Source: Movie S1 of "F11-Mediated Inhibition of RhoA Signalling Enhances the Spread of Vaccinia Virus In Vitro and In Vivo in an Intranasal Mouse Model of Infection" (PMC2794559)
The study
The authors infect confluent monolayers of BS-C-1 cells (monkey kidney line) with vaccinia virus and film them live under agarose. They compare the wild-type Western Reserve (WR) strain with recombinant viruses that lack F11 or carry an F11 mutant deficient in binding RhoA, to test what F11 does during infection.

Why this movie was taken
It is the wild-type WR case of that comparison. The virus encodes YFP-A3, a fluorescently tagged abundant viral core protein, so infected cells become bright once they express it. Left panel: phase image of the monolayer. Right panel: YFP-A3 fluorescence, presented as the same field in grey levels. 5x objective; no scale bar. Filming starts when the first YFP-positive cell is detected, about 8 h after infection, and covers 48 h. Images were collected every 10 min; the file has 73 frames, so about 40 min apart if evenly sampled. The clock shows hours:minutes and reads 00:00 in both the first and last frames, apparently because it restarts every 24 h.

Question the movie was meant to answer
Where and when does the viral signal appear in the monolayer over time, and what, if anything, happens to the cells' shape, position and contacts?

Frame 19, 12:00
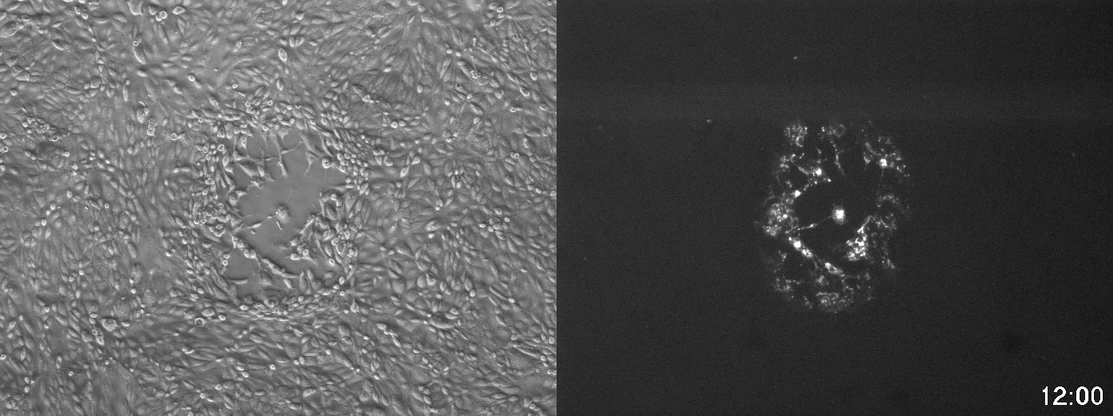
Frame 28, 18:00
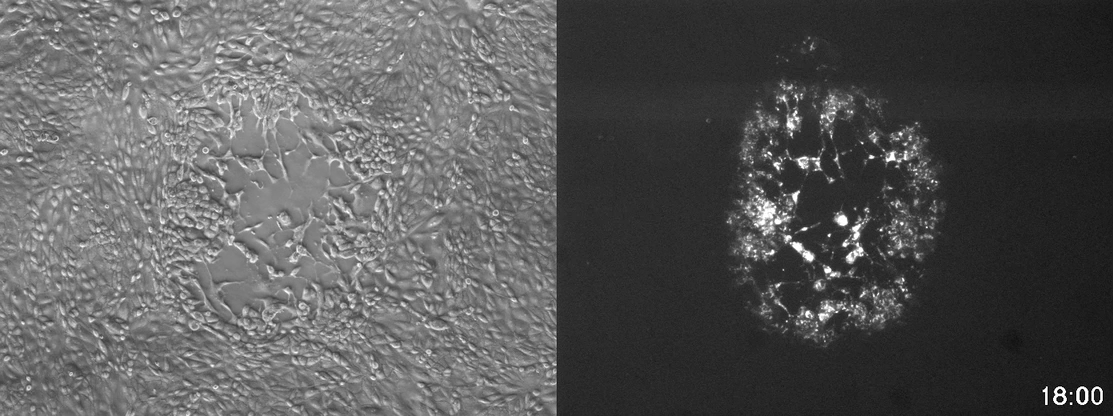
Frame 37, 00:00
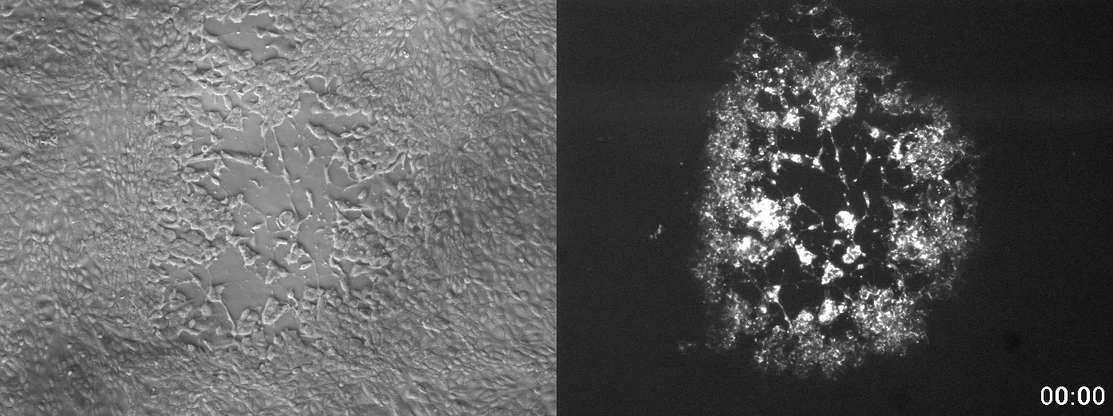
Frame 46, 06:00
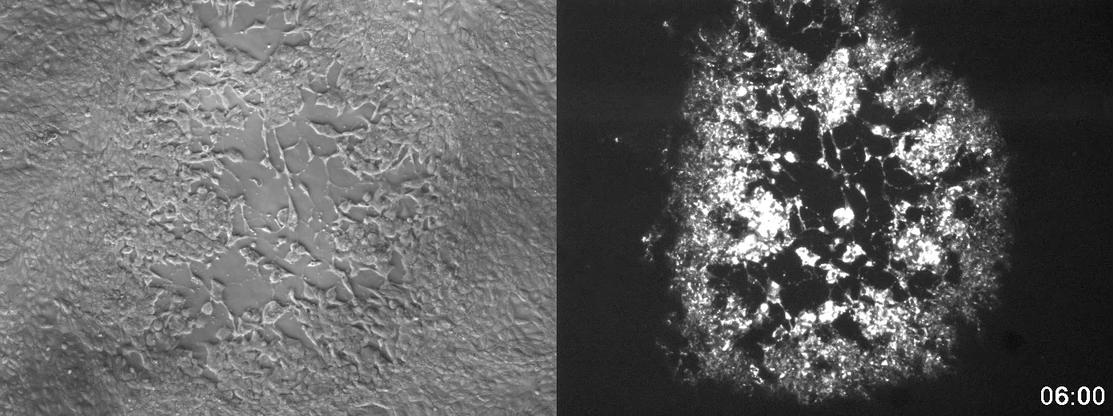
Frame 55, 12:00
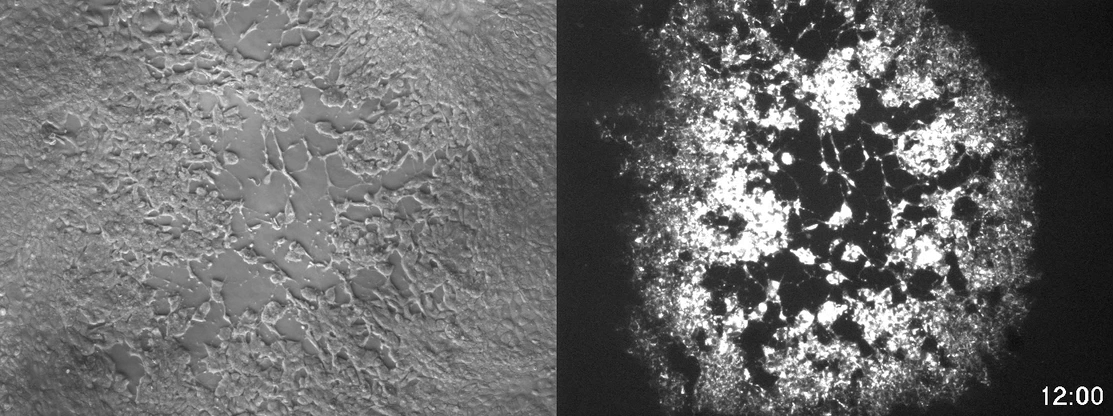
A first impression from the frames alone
A solitary infected cell waits many hours before its neighbours light up, while the nearby front recruits a row every few hours. Seen: the focus beside the plaque appears at about 20:00 (frame 31), becomes elongated and slightly branched, and stays roughly one cell in size until about 04:40 (frame 44), when signal spreads around it. That is about 8 h. The upper satellite waits about 4 h and the distant one nearly 5 h. The front crosses a row in an estimated 2-3 h. Known: this strain needs 5-6 h to make new virions, and repulsion of incoming virions by early-infected cells can speed spread. Inference: the solitary foci act as an internal control, with spread from one cell paced more by the full replication cycle and spread at a dense front running faster. Fast spread may therefore be collective, needing many virions or several infected rows. This does not depend on comparing with literature timing alone.

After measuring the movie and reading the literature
Lone infected cells wait before their neighbours glow
In one growing vaccinia plaque, all four infected cells seen lighting up ahead of the edge took roughly 5-8 hours before clearly separate cells lit up around them, while the edge covered a similar distance in about 1-2 hours; this is broadly expected when one young source is compared with many sources of mixed ages, and does not show that viruses at the edge cooperate.

A vaccinia plaque begins with one infected cell and widens as neighbours become infected. In this movie a few cells also light up ahead of the edge. The first reader noticed that such a cell stays alone for hours while the edge sweeps outward, and suggested that rapid spread is collective. The tests that would show a cause (tracking parent and offspring cells, an early reporter, repulsion mutants) could not be run, so cause stays untested.

The timing is real in four of four foci, all in one plaque. The focus beside the plaque appears in frame 31 (20:00), and separate spots surround it only at frames 43-44, 8-8.7 h later. A second lobe seen after about 2 h may be the same cell elongating or a first neighbour. The upper satellite waits 5.3-6 h, the distant one about 5-6.7 h and a lower one 6-8 h, the last two as the front arrives. For 120 leading-edge points the median wait for signal 10-28 px outward is 1.3-2 h, and none waited 4.6 h. These are pixels, not tracked cells, which shortens the nearest values. The edge advances about 6 px/h.

The inference is weaker. A lone focus is one young source; a cell beyond the front faces many sources of all ages, and infection can skip rows, with signal 20-38 px from the founder by frames 4-5. In a simulation without cooperation, isolated cells were slower than the front in 18 of 18 settings. The contrast alone therefore does not demonstrate cooperation. The match in size is loose: one setting of 18 came close, and the real front was faster and more regular than simulated. An extra process, such as published virion repulsion, is not excluded.

YFP-A3 also marks infection late. Clearings open around two foci before most neighbours glow, and the authors report contraction 2-3 h before YFP.

Mutant movies S2 and S3 show no clear satellites, so the comparison cannot be repeated. Founders are already bright when filming begins, so their delay is unknown.

The paper reports a roughly 10 h delay before linear plaque growth, not the satellites. The central puzzle is known: WR takes 5-6 h to make virions yet crosses a cell every 1.2 h. Eight searches found no satellite-versus-front comparison, though Doceul 2010 was not opened. This is a small new illustration of known behaviour.

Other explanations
(a) True cooperation (many virions per cell speed expression at the front). For: delay gap; real front faster and more regular than the no-cooperation null. Against: null gives the same direction in 18 of 18 sets; virions per cell not visible. About 15% as a needed component.
(b) Repulsion of superinfecting virions by early-infected cells (Doceul 2010, via PMC3187608 and PMC3709573). For: published, same strain; could explain the fast regular front. Against: invisible at 5x, untested here. Likely contributor, about 50%; compatible with the best explanation.
(c) Late marker: the paper says contraction precedes YFP by 2-3 h; clearings open at the upper focus by frames 24-26 and the distant one by frames 46-48. Inflates absolute delays; expected to affect front and foci alike, not tested separately.
(d) Selection: foci are recognised because they stay alone; fast-spreading ones would merge. Only 4, chosen by eye. 0 of 120 front points at 10-28 px were as slow as 4.6 h, but front points have many sources, so this does not exclude selection.
(e) Debris, drift, display threshold. Against: all four foci become part of infected patches, and the gap survives +10, +15 and +25.

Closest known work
Nearest opened: PMC3709573 (passages): WR makes new virions at 5-6 h yet spreads 1 cell every 1.2 h, attributed to repulsion needing A33/A36. Same: fast front versus slow cycle. Left as new: only the same-dish contrast between four isolated cells and the front. PMC3187608 (opened in full): commentary on Doceul 2010; early-infected leading cells carry virions made by neighbours; no satellites. Doceul 2010 itself not opened, so its videos may show this. PMC2794559 (source, opened): initial lag then linear area growth. Abstract only: PMC4863613 (Infectio, spread simulation) and PMC5094736 (HIV: multiple infections per cell give earlier expression, the cooperative rival in another virus).

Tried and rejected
Founder as a counter-example (spreads within about 2 h of filming): not usable, because it is already at peak +98 in frame 1 and its neighbours are already contracting. Of four satellites, the distant one reached that level about 2 h and the near one about 6 h after onset; the upper and lower did not in the window measured. The founder's true delay is thus unknown and neither supports nor refutes. Phase clustering at the near focus as hidden early infection: rejected, since the small-cell cluster is there by frames 16-20, long before YFP. Dim earlier spread below display threshold: tested at +10, +15, +25; changes delays, not the gap; the dim patch by the upper focus remains unexplained. Early plaque radii in a check are unreliable (clock or noise), so only 16-32 h was used. Movies S5 and S6 not opened.

